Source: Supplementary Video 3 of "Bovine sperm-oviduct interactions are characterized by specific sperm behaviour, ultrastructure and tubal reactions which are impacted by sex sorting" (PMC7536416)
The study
The authors place frozen-thawed bull spermatozoa, conventional or sex-sorted, on pieces of oviduct taken from cows after slaughter, film them live, and ask how sperm behave on the lining, how the oviduct responds, and whether sorting matters.

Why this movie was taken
It is part of the basic description of sperm behaviour in the oviduct, and lets neighbouring spermatozoa be compared. It is a single-panel side (lateral) view of the inner surface of the ampulla, whose epithelium bears cilia. The numbers 1, 2 and 3 mark three spermatozoa; number 2 is conventional according to a figure legend, and the others are presumably from the same sample. Nothing is stained: this is greyscale light microscopy, 40x water-immersion objective, 37 °C. Opened ampulla pieces (diestrus) were incubated with about 1 million sperm for 15 min before imaging. The paper says the movie is in slow motion; the printed clock runs from 0 to about 15 s, and may not be real time. No scale bar; time since sperm were added is not given.

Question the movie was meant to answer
How does each numbered spermatozoon sit against the epithelium, and what, if anything, do its head and tail do over time?

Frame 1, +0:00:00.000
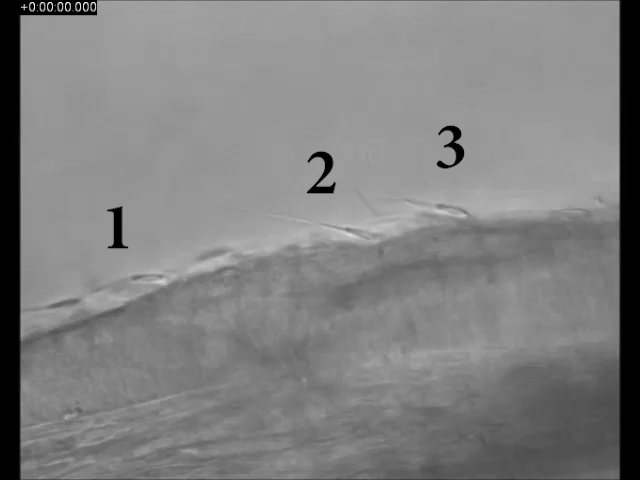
The oviduct ampulla holds sperm at its lining. Here the epithelium is seen edge-on, with the fluid-filled lumen above a sheet of tall cells and probably fibrous connective tissue beneath it. The pale fringe on the luminal surface is most likely the cilia of the multiciliated cells, whose beating moves fluid and, after ovulation, the egg complex. In cattle, other work shows that proteins on the sperm head bind sugar-bearing or protein receptors on ciliated cells. Binding helps sperm stay alive, and release is linked to capacitation and more forceful tail beating. The movie tests whether neighbouring sperm on one stretch of lining behave alike: whether each is anchored, and whether its tail beats.

All three numbered sperm are already at the surface. Sperm 2 and 3 meet the fringe head-first at a shallow angle, their tails slanting back into the lumen, as expected if the head is the attachment site. Sperm 1 lies flatter, its head at the outer edge of the fringe and its tail hard to follow, so it may be bound to cilia tips or simply resting there. Other unnumbered heads lie nearby. A still frame cannot separate firm binding from passing contact, or a living, beating tail from an immotile one.

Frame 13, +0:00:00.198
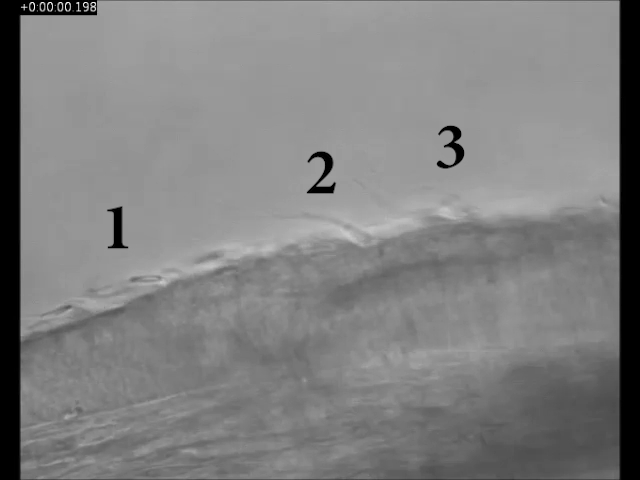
Sperm 2 and 3 are alive and tethered: their tails bend while their heads stay on the lining. Sperm 2's tail goes from straight to curved, straightens, then arches into the lumen, with its head tip still in the same patch of fringe. Sperm 3 is held less tightly: as it swings to a steeper angle, its head end moves upstream, away from sperm 2, by about 0.7 of a head length, its outline blurring in between. In a sperm tail, ATP-driven dynein motors slide microtubules to make such bends; with the head held, thrust probably goes into pivoting rather than travel. Cilia could rock the cells too, but bends far out along sperm 2's tail favour its own beating.

Sperm 1's head only tilts slightly in place. A thin line trailing from it shifts, but it could be tail or cilia, so its motility remains open. The neighbouring head rocks and the fringe changes shape, consistent with beating cilia. Holding position this briefly suggests attachment but does not show how strong it is.

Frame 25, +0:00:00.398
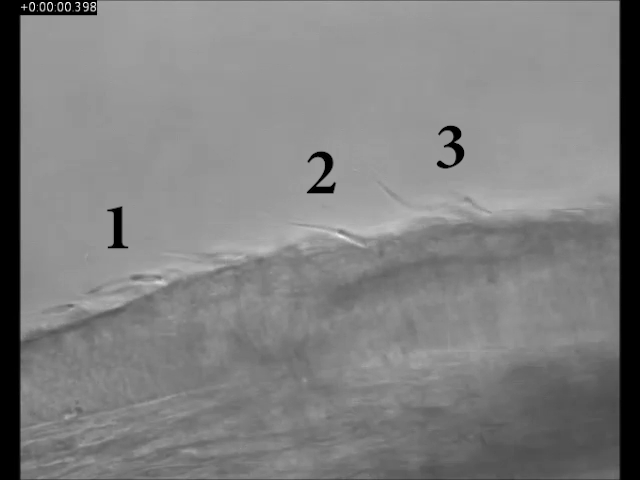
The heads of sperm 2 and 3 stay docked while their tails keep bending, so attachment is restraining them without stopping their motors. Sperm 2's arched tail straightens, holds nearly straight, then begins to curve again, its head tip staying in the same patch of fringe. Its head also turns from dark to bright. Bull sperm heads are flattened paddles, so this probably means the cell is rolling or tilting about its attachment, although a focus shift could contribute. Sperm 3 returns to focus with its head end still at the upstream spot it swung to, and a curved filament now reaches into the lumen behind it. This could be its own bent tail, or that of a neighbour.

Sperm 1 rocks slightly and comes back, its outline changing from an open oval to a narrow bar, as if turning edge-on. The curved line trailing from it is now clearer and may be its tail, but active beating is unproven. The unnumbered head beside it blurs and shifts more, probably carried by beating cilia or its own tail.

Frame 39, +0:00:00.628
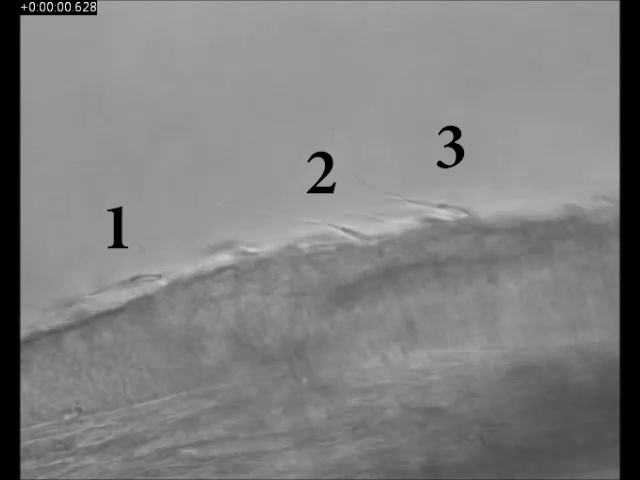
Attachment lets these cells swing on their moorings, and sperm 3 shows this best. Its head end returns toward sperm 2 by about 0.7 of a head length, to roughly where it began, staying in the fringe, while its tail changes from curved to nearly straight. The curved filament behind it joins its tail partway through, so it was most likely sperm 3's own tail. A head bound to flexible cilia would move out and back like this when pulled by tail or ciliary strokes. Sperm 2's head tip stays put while its tail keeps bending and its head turns dark again, supporting rolling about the attachment.

Sperm 1 again changes between a narrow bar and an open oval without leaving its place. Its unnumbered neighbour alternately sharpens and blurs, as if repeatedly carried through focus, probably by cilia. Between sperm 1 and 2, a blurred head-like body rises at the fringe and a thin filament appears briefly, perhaps another sperm's tail. No numbered cell detaches.

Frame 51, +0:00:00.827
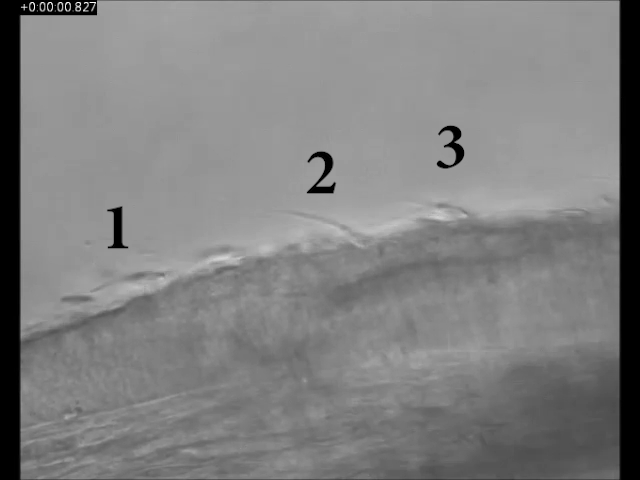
Sperm 2 shows the tethered beat most clearly yet: its tail, short and nearly straight at first, ends as one long smooth arch into the lumen while the head tip stays in the same patch of fringe. A bend running this far from the surface is hard to explain by ciliary pushing, so dynein in the tail is almost certainly driving it. The head thins to a narrow line, again suggesting rolling.

Sperm 3's head end now keeps to its downstream position, where it started, so its excursion was reversible and did not lead to release. Its tail is long and clear, then lost, then clear and lost again, probably because the beat sweeps through the thin plane of focus.

Sperm 1 still rocks in place. The curved line repeatedly joins its head, so it is probably this cell's tail, lying along the cilia tips; whether it beats by itself is unclear. Its unnumbered neighbour shifts back and forth without leaving, as expected of a head on moving cilia or a loose tether.

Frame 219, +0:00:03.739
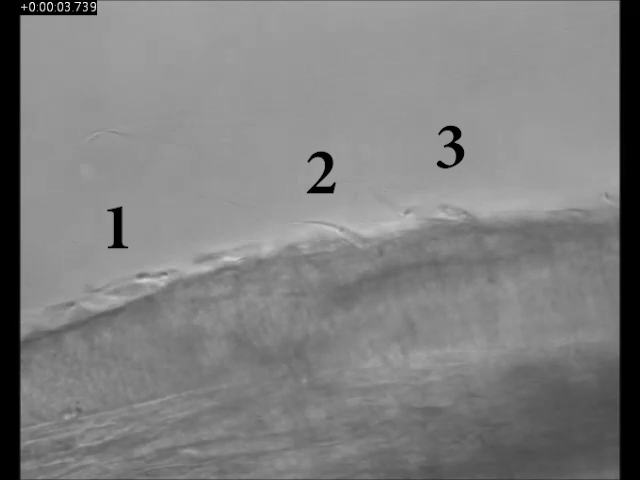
All three sperm keep their places while the fluid above them moves, so their attachment now resists a visible current. A granular clump sinks from the lumen to the fringe and sweeps over sperm 1, and a pale round body with a curved filament, possibly a free, out-of-focus sperm, crosses the lumen from beyond sperm 3 to beyond sperm 1. Both go the same way, but the clump speeds up from about 70 to 150 µm per clock second as it nears the fringe, twice as fast as the distant body (scaled to a 9.2 µm bull sperm head, PMC9832681). Flow quickest beside the cilia points to ciliary driving, though the two may lie at different depths.

The heads of sperm 2 and 3 point into this current with their tails trailing downstream; sperm 1 probably lies likewise. Flow can align a head-anchored cell like a weathervane, although sperm may also have turned upstream before binding; free bull sperm do this in shear (PMC4031982).

Sperm 2 still bends its tail around the same head site. Sperm 3 swings upstream to a steep pose and back twice, its tail at times hooked nearly upright into the lumen. Sperm 1 rocks in place as free material passes, making true attachment more likely than simple resting, but its own beating remains unproven.

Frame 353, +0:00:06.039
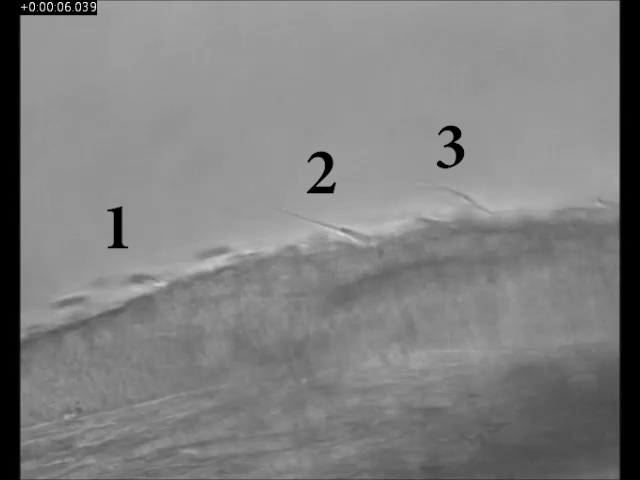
Attachment outlasts the passing flow: the clump and free body have gone from view, but all three numbered sperm remain on the lining. Sperm 2 is the firmest, its head tip still in the same patch of fringe while its tail keeps changing curvature. Sperm 3's hold is looser but not failing. Its head end moves upstream and back repeatedly, each time by about 0.7 of a head length, and it ends this interval upstream and steep. Such a two-position swing fits a compliant tether rather than gradual release. A head bound to bending cilia, or to only a few contacts, could move this way.

Sperm 1's head still rocks in place, while the curved line joined to it changes from a loop to flatter shapes before fading from view. That suggests a flexible tail, but because it lies within reach of the cilia, they could be bending it. Its unnumbered downstream neighbour travels farther, disappearing and returning higher above the cells, probably riding ciliary strokes on a weaker tether.

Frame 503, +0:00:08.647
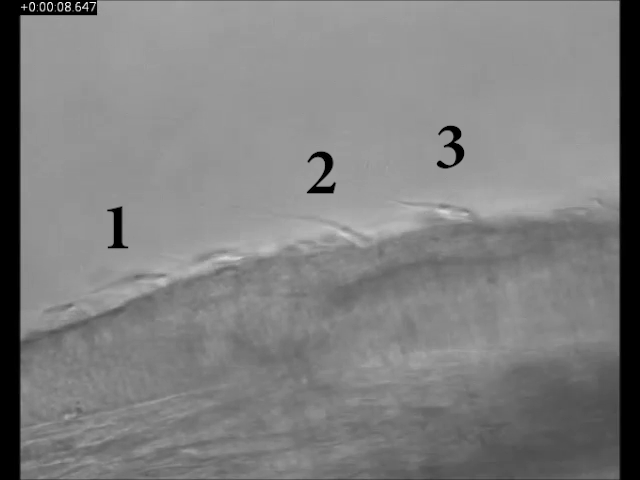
Sperm 3 keeps swinging between its two postures without letting go. Steep at first, it drops to lie low with its head end back toward sperm 2, stands steeply upstream again for most of a clock second, then lies low once more, its bright head exposed and its tail trailing downstream. The low pose is therefore one limb of a recurring swing rather than a new resting state. A head held by bending cilia or a few contacts could move between such positions; its own tail is a likely driver, and flow may help lay it down.

Sperm 2's tail still straightens and curves while its head tip stays in the same patch.

Sperm 1 also holds its place, and its attached filament alternates between an arch and a nearly straight line, sometimes reaching its downstream neighbour. This strengthens the case that it is sperm 1's flexible tail, but cilia could still be moving it. That neighbour keeps tilting and shifting without leaving, consistent with a looser tether.

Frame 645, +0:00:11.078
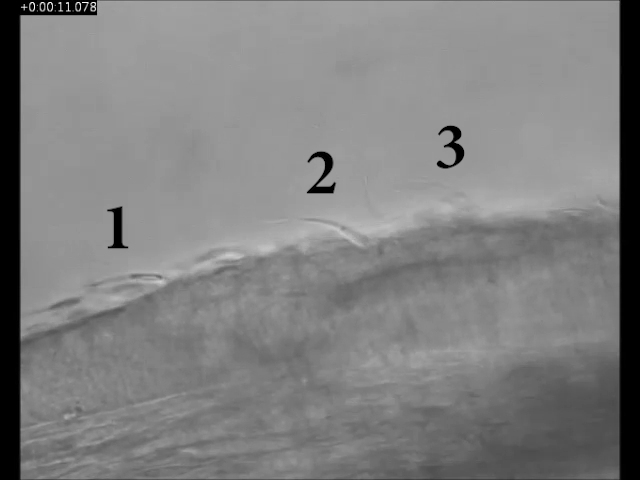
Sperm 3 repeats its swing: low at first, it stands steeply with its head end upstream, returns to the low pose for most of a clock second, and only in the last frame blurs. Similar single-frame blurs have come as it passes between postures, so this one is most likely the start of another upward swing through the plane of focus; nothing is seen departing.

The current has not stopped. Large, blurred bodies cross the lumen well above the cells in the same downstream direction, one from beyond sperm 3 to near sperm 1, while the numbered cells stay put.

Sperm 2 remains the steady case: its tail straightens and then arches again around a nearly fixed head tip, so both its motor and its anchor persist.

Sperm 1 still alternates between a bar and an open oval in place. Its filament keeps much the same arch from the head in many frames, more like a carried tail than one passing bends, though its beating is still unresolved. Between sperm 1 and 2, a blurred head-like body lifts above the fringe and drops back, consistent with a loosely tethered sperm moved by cilia or by its own tail.

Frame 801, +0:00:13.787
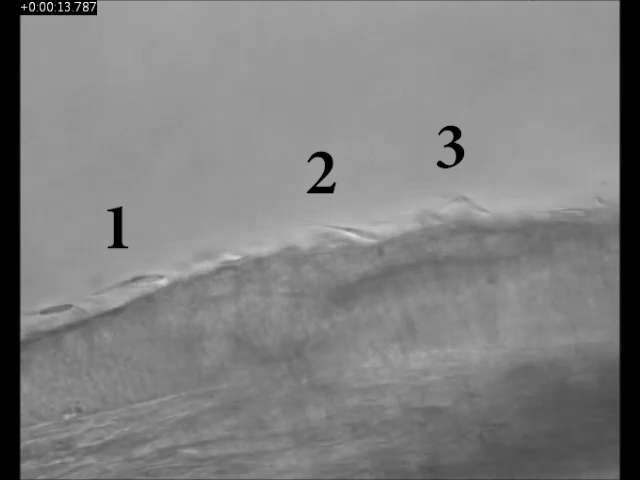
Sperm 3 stays attached and repeats its swing: steep and upstream as the interval opens, then low, steep, low and steep again, its head end moving about 0.7 of a head length each time. Its long tail reaches into the lumen, nearly straight in some frames and sharply bent in others. This is a tether that yields to tail or ciliary forces without breaking.

The last of the blurred bodies high in the lumen drifts out beyond sperm 1, so the current still runs past cells that hold their places.

Sperm 2 keeps bending its tail, and its head tip shifts by about a quarter to a third of a head length as the head turns: its hold is tighter than sperm 3's, not rigid.

Sperm 1's head still turns between bar and open oval in place. Its filament never sweeps far into the lumen as the other two tails do, so passive movement by cilia is the simpler reading, although a weak, confined beat is possible. Its downstream neighbour also tilts without leaving. Neighbouring sperm thus share retention but differ in mobility, and these frames cannot say whether that reflects sperm physiology or local attachment.

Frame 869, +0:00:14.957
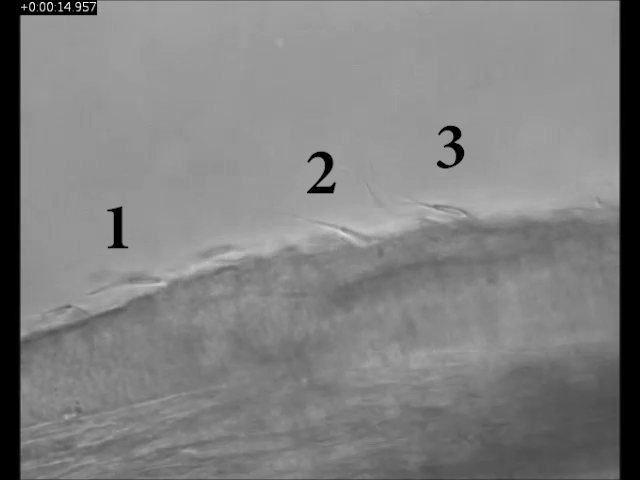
The lining still holds all three sperm as the movie ends, and the current is still running: a small particle drifts steadily through the lumen from above sperm 3 past sperm 2, the same direction as the earlier material, as expected of flow probably driven by cilia. Sperm 3's head end drops back toward sperm 2, moves upstream again, then returns, each time by about 0.7 of a head length. This repeated, reversible travel supports a compliant tether over progressive release. A steep filament twice appears between sperm 2 and 3; it is most likely the far part of sperm 3's deeply bent tail, with the join out of focus, as in earlier frames where the two could be seen to connect, though another cell's tail cannot be excluded.

Sperm 2 ends with its tail extended into the lumen after further bending, its head nearly in place. Sperm 1 still rocks in place with its filament close to the fringe, so independent beating remains unproven. The blurred body between them rises and falls without leaving, probably held more loosely. Retention is therefore compatible with vigorous tail beating, but binding molecules and capacitation cannot be judged here.

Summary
The ampulla's lining holds sperm by their heads while leaving their tails free to work. Other studies attribute this to sperm-head proteins binding the epithelium (bovine BSPs: PMC9139440); no molecules are visible here. All three numbered sperm are at the surface from 0 to 14.957 s. Sperm 2's tail straightens and arches far into the lumen, almost certainly driven by its own dynein motors, around a nearly fixed head tip. Sperm 3 swings its tail too, sometimes hooking it nearly upright, and its head end shuttles about 0.7 of a head length (roughly 6–7 µm) between a low and a steep, upstream pose, about a dozen times. Its blur near 11.1 s lasts one frame. Sperm 1 rocks in place with a filament, probably its tail, close to the cilia.

Free material drifts the same way throughout, most clearly at 1.3–4.0, 9.6–12.2 and 14–15 s, so attachment withstands a lasting current. A clump moved at about 150 µm per clock second beside the fringe, against 70–80 for material far above it (scaled to a 9.2 µm head, PMC9832681), which points to ciliary driving. Particles in bovine ampulla average 127 µm/s (PMC4832340), so the clock is probably near real time. The tissue edge stays level while the fringe moves, so tissue movement does not explain the motion.

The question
Largely answered. Sperm 2 lies at a shallow angle, head tip in the fringe, shifting only slightly and probably rolling; its tail beats throughout (clearest at 0.8, 3.739 and 11.078 s). Sperm 3 is also held head-first but more loosely, with large tail bends. Sperm 1 lies flattest, its head alternating between open oval and narrow bar (0, 0.628, 11.078, 14.957 s). The authors' legend checks vital and bound at a tangential angle, 1 immotile and 3 hyperactive. Sperm 1 fits: heads in their companion movie of immotile, sex-sorted sperm also rock and turn between bar and oval, so cilia can do this, though a weak beat is not excluded. Sperm 3's large bends fit hyperactivation, which is high-amplitude, asymmetrical beating (PMC9019019). No release is seen. Binding strength and true beat rates cannot be read: new images come about every 33 ms (30 per clock second), while cilia in bovine ampulla beat at 17–20 Hz (PMC4832340), too fast to follow at this rate.

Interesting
1. Slow rhythms may be stroboscopic. Sperm 2's head turns about 3.2 times per clock second; sperm 3 shuttles every 0.8–1.9 s; the head-like body between sperm 1 and 2 rises abruptly and sinks slowly every 0.7–1 s until 9 s, then at up to nearly 2 s. The patterns are clear, but sperm 3 can jump between postures from one image to the next, so a fast beat sampled too slowly is a likely cause for it and possible for the others. Filming above 200 images per second, comparing live and immotile sperm, would test this.

2. Sperm 2 and 3 point into the current, and sperm 1 probably does too. Flow may align tethered cells, or sperm may turn upstream before binding, as free bull sperm do in shear (PMC4031982). Ampullary flow in cattle runs toward the uterus (PMC4832340), so these heads probably face the ovary. Alignment is fairly certain, its origin unknown. Reversing flow over bound sperm and filming arrivals would separate these.

3. Sperm 3's head shuttles without release, although in pig sperm inducing hyperactivation sufficed for release from immobilised oviduct glycans (PMC9019019). Sperm 3 may be bound to bending cilia or by fewer contacts (moderately likely), and the movie may be too short to see release. Labelling cilia and membranes, arresting cilia, or following such cells for minutes would test this.

